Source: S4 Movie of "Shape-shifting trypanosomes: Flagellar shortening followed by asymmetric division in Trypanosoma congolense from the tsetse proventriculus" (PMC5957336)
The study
The authors dissect infected tsetse flies, release trypanosomes from the proventriculus (the valve between foregut and midgut), culture them on glass coverslips, and follow cell shape, the flagellum and division as the parasites change from one life cycle stage to the next.

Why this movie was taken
Much of the study uses fixed cells, so this one looks at living cells. They are strain 1/148 carrying YFP-tagged PFR1, a major protein of the paraflagellar rod, which runs along most of the flagellum but not into its free part. The cells are in their first division in culture. One field, no side-by-side panels: the first part is phase contrast (grey), the later part YFP::PFR1 fluorescence (green, brighter where there is more tagged protein). 27 frames; no clock or scale bar is visible in the two frames seen, and the frame interval is not stated.

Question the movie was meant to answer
In live dividing cells, how is tagged PFR1 distributed along the flagella, does this differ between the cells of a pair, and how does it relate to where cells contact the glass?

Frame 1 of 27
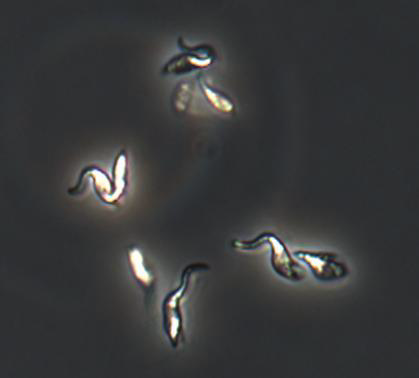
These are *Trypanosoma congolense* from the tsetse proventriculus, taken at the stage between midgut infection and colonisation of the mouthparts, where known epimastigotes anchor to the surface by hemidesmosome-like junctions (PMC3384477) on the flagellum. Each cell has a microtubule-supported body and one flagellum attached along it, whose axoneme drives swimming, with the paraflagellar rod, a lattice containing PFR1, running alongside. In trypanosomes generally, a dividing cell keeps its old flagellum and builds a new one, and cleavage proceeds from the anterior end, so daughters can inherit flagella of different age, length and composition. Tagged PFR1 will show how much rod each flagellum carries, and whether rod and glass contact are related.

For now only phase contrast reports on the cells. They lie in small groups, and several look like late-dividing or just-separated pairs. In the clearest, one partner draws out into a long, sinuous anterior end, probably carrying the flagellum, while its neighbour is short and stout, which hints at unequal daughters. Another cell, or joined pair, is sharply folded. In the uppermost pair the sibling appears twice with a faint fan between, so it probably swung during the exposure; the small cell at lower left trails a blurred process and may stand partly off the glass. One still cannot show which cells are attached or where PFR1 lies.

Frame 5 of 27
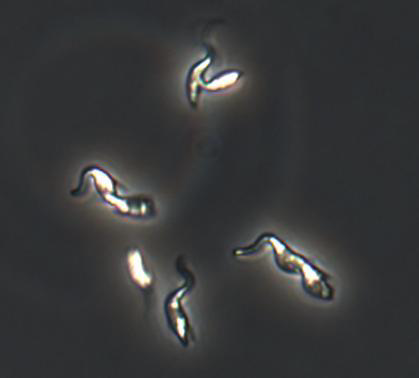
The partners stay linked and flex against each other, and no pair separates, which suggests late cytokinesis with motile flagella. In the folded pair, the partner with the long, sinuous anterior end holds its place while the other stays bent back, then swings outward by the last frame. The unequal pair behaves similarly: the elongated partner's front end barely shifts while its stout sibling pivots, its tapered end against the partner's rear flank. Those steady fronts are probably held on the glass, though phase contrast cannot show the contact or which flagellum provides it.

In the other two groups the front end moves, but not its base. In the uppermost pair the long partner's body turns and its thin front uncurls and leaves focus, yet the narrowing between body and front stays nearly in place; its sibling swings in from below, tapering to a narrow link on the partner's flank. Below, another elongated cell bends its front over while its body and the base of the front stay put. A grip part-way along the flagellum, with the tip free, could explain both, so a moving tip does not by itself mean an unattached cell.

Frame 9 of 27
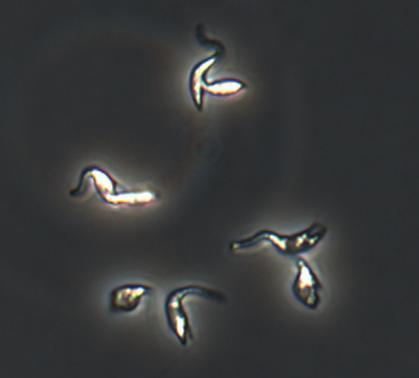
Cytokinesis looks close to complete in the unequal pair, leaving a narrow hinge about which the siblings can move independently. The elongated partner's rear swings sharply away late in the interval, blurred by its speed, while the stout sibling keeps its orientation, its tapered end against the partner's flank. Whether a cytoplasmic bridge survives or the two merely touch is unclear.

The elongated partner's front end barely shifts despite that swing, and its rear turns about the place where body narrows into front. The folded pair likewise holds its front while the sibling's free end flexes through focus. Both support anterior attachment, probably flagellar. The lower elongated cell sweeps its front end sideways, but the base of that front and the body behind it do not move; the uppermost pair's front recoils into focus, again from a steady base, as its sibling swings down and back. These fit a grip behind the tip, although a stiff, resting body would look similar. The small cell at lower left turns but hardly travels, so it may be tethered too. PFR1 is not yet reported.

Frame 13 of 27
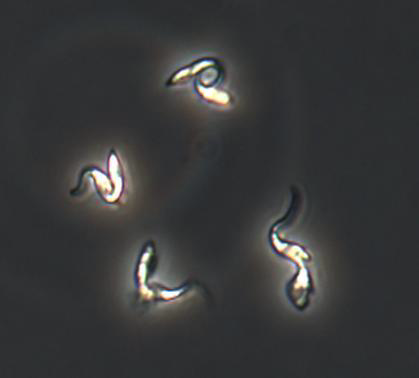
Flagellar beating swings both ends of the elongated cells, while the narrowing between body and front keeps its place, which points to an anchor part-way along the flagellum. The unequal pair shows it best: the elongated partner's thin end swings round by roughly a right angle, blurred midway, then its body turns until its rear lines up with the sibling's tapered end, all about that narrowing. The stout sibling hardly moves, so it may be held as well. The folded pair keeps even its thin front still after its sibling folds back sharply early on.

In the uppermost pair the front curls over into a loop and the long partner's rear swings around, again without shifting the base of the front, so a free tip can coexist with a held cell. The small lower cell turns from nearly end-on to side-on, showing its thin process. In the last frame its elongated neighbour's rear swings up through about a right angle, around the steady base of its own front, and the two bodies meet end to end. They are probably another dividing pair joined by a bridge too thin or defocused to see earlier, though a collision is possible. PFR1 remains unreported.

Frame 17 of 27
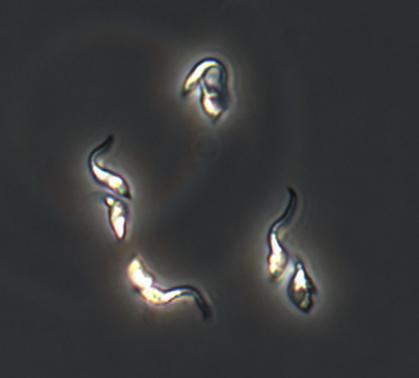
The folded pair opens into two separate-looking bodies, so cytokinesis here is at or near abscission. The sibling whips out of focus midway, then reappears beside its elongated partner with a clear gap between them. It next pivots so that its tapered end lies by the partner's rear, leaving a hair-thin bridge or simple contact possible. The partner's front swings round too, but the place where its body narrows into that front hardly moves, so the hold is probably there, behind the tip, and survives the opening.

In the unequal pair, the partner's rear swings past its sibling's tapered end, leaving only a narrow gap, while its front and the stout sibling both hold still. Both cells may be held.

The two lower cells remain hinged through repeated swings, which favours a dividing pair over chance collision. One has a long front, steady for now, and its partner is stouter, so unequal daughters look like a recurring pattern. Only PFR1 can show whether their flagella differ.

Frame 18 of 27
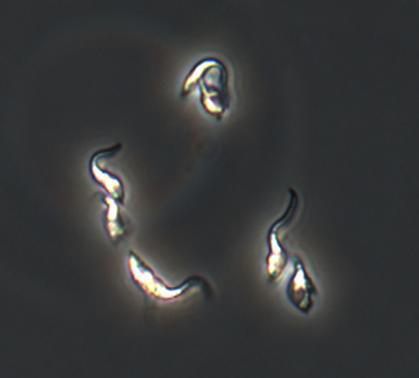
The right-hand unequal pair hardly changes: the elongated partner's sinuous front, the stout sibling and the narrow gap between them all hold. This favours anchorage of both cells, though weak beating over one interval would look similar.

The formerly folded pair, by contrast, still flexes. The elongated partner bends its front tip over from a base that stays put, so the tip is free but the cell still seems held, and its rear closes against the sibling's tapered end. The sibling's far end kinks and softens in focus, probably as its own flagellum or the partner's pull twists it. The gap therefore reflected posture as much as cleavage, and a bridge may persist.

In the lower pair the waist almost disappears as the two bodies line up or overlap, so they now resemble one long cell. Fusion is unlikely; rotation probably hides the cleft. Its front tip, steady over the previous frames, curls and softens in focus, while the base of the front again keeps its place. The uppermost pair is nearly unchanged, with its loop intact.

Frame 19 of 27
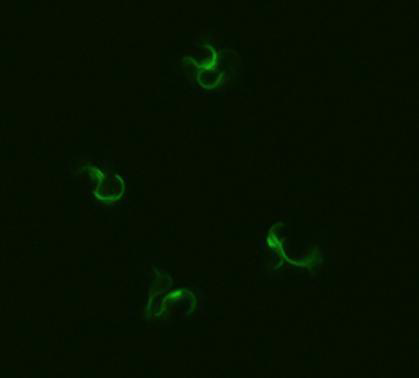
Each pair carries YFP::PFR1 in more than one curved line, as expected if both siblings have a paraflagellar rod, but the protein is unevenly spread. In the lower pair one flagellum has a short, intense patch part-way along, with dimmer rod on either side, while the sibling's rod is faint and lacks a comparable patch. Because this patch lies clear of the other flagellum, overlap is an unlikely explanation. The other pairs each have a bright stretch too, though in the right and upper pairs rods lie close together and could add their signals.

In all four pairs the brightest stretch falls where the elongated partner's body narrowed into its front in the preceding phase-contrast view, the same place that had stayed still while tips and rears swung. The enriched flagellum therefore probably belongs to the elongated partner. The patch may be a local accumulation of rod material, perhaps a thickened region where the flagellum grips the glass. A held segment would also look brighter than a beating one, whose signal smears during exposure, as in the faint fans here. Repeated views must separate these. The two rods confirm that the lower "long cell" was a pair.

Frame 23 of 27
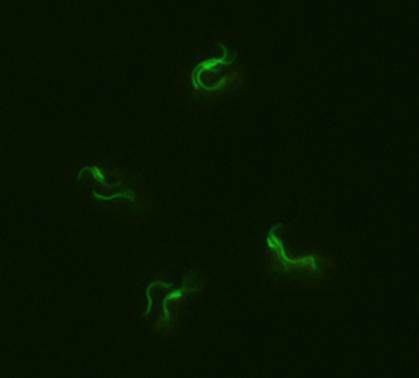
One flagellum in at least two pairs carries a local enrichment of YFP::PFR1 that behaves like an attachment point. In the lower pair the patch keeps its place while the flagellum on either side flips its curve around it, and the sibling's rod lacks a patch even when sharp, at roughly half the patch's signal. The left pair repeats this: a broad, bright patch holds still while thin rod bends on both sides, and its sibling, more evenly labelled, lashes its far end. This weakens my motion-blur explanation. The left patch also stands clear of its sibling by the end, so crossing flagella cannot account for it.

The right and upper pairs also keep a fixed brightest stretch. In the right pair the other flagellum sweeps beside it; in the upper pair the front rod uncurls and swings around it. Closely apposed rods could add signal in both, and the upper pair's front is itself bright at first. *T. congolense* is known to attach through a plaque on the flagellum (PMC10919850), so the rod is probably thickened where that grip lies, although contact itself is not imaged. Thickening is not a general rule: in *Leishmania*, attached cells dismantle the rod (PMC10195081). The left pair's rods separate, but PFR1 does not outline the bodies, so abscission is unproven.

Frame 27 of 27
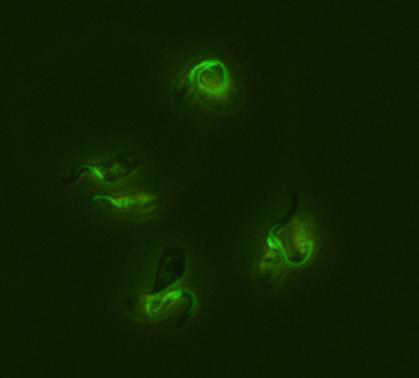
The elongated partner is confirmed as the owner of the PFR1-rich flagellum in the left pair, because transmitted light added late in the interval shows bodies and rods together (so the overall brightening is not new YFP). There the patch sits where the body narrows into its long front, dimmer rod continues back along the body's edge, and the rod signal stops before the dark tip, as expected for a free flagellum. The right pair is similar, with its patch at the base of a thin dark end, and in the lower pair the patched rod leads forward into a dark tip.

All four brightest stretches hold still while flagella bend around them. The left sibling, without a comparable patch, swings its far end down and back. Its bright, defocused body contrasts with its partner's dark, sharper one, but in the lower pair the sharp, dark body seems to be the sibling's, so focus does not tell reliably which cell lies nearer the glass. The left sibling's near end also stays put, so contact may not require a patch, or a fine bridge holds it. The visible gap favours late abscission.

In the upper pair the front folds over and the rods curl into a ring, so overlap still confuses ownership. Rod thickening at an attachment site, probably on the older flagellum, fits best, but neither contact nor age is shown.

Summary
Live *T. congolense* in late division stay as four pairs, held in place while their flagella beat. No clock is given, so times are frame numbers.

In phase contrast (frames 1-18), siblings swing about narrow hinges. In at least three pairs, one is drawn out into a long front end and the other is stouter. Tips and rears of the elongated cells swing, but the narrowing between body and front keeps its place in all four pairs. The left pair opens a gap by frame 16, but neither the siblings' separation nor a surviving bridge is proven.

YFP::PFR1 (frames 19-27) shows dim rod along the flagella, plus a short bright patch on one flagellum of the left and lower pairs, a similar patch in the right pair and a less local bright stretch in the upper pair. These move by no more than a few per cent of a cell length while neighbouring rod bends, and they lie at the same narrowing that was steady in phase contrast. By frames 26-27, bodies and rods are visible together, placing the left and right patches where the elongated cell narrows into its front.

The anchor is probably there, with the tip free. Local rod thickening at an adhesive site fits best.

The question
Partly answered. Tagged PFR1 is uneven: one flagellum carries a local enrichment with dimmer rod on either side, and the signal stops before the dark tip. Siblings differ clearly in the left and lower pairs (frames 19-27), where the other rod lacks a comparable patch and has roughly half its peak signal. The elongated partner owns it most clearly in the left pair (frames 26-27). The right pair probably agrees, but rods lie close together. In the upper pair the brightest stretch is also fixed, at the base of the elongated cell's front, but rods overlap and finally form a ring.

The link to glass is inferred: patches stay put while cells pivot. Contact itself is never imaged, and the left sibling, without a patch, can also hold one end still.

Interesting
1. The elongated cell pivots about a point part-way along its flagellum, leaving the front free to bend. A small contact could hold the cell while permitting rotation. Fairly sure of the pivot, which recurs in four pairs, and it agrees with the same study's longer time course, where attachment shifts from the anterior tip to the mid-cell. In *Leishmania*, by contrast, attachment dismantles the rod (PMC10195081), so a rod enriched at the grip would be a different solution. Simultaneous TIRF or interference reflection with YFP::PFR1 would test it.

2. Unequal shape recurs with unequal PFR1, suggesting that division produces one adhesive daughter and one better able to disperse. The shape difference is fairly clear; the fates are a guess. In *T. brucei*'s asymmetric division the long daughter keeps the mature flagellum (PMC7132888), so the patch may likewise mark the older one. Following daughters after separation, with old and new flagella marked (for example by pulse-labelled tagged PFR1), would test this and whether the other daughter later attaches.

3. The beating sibling repeatedly pulls on a hinge while its partner stays anchored, so traction may help abscission. Low confidence: no separation is proven, and a sibling may hold the glass itself. Compare abscission times on adhesive and non-adhesive surfaces, or after impairing motility, with a membrane marker to reveal bridges.

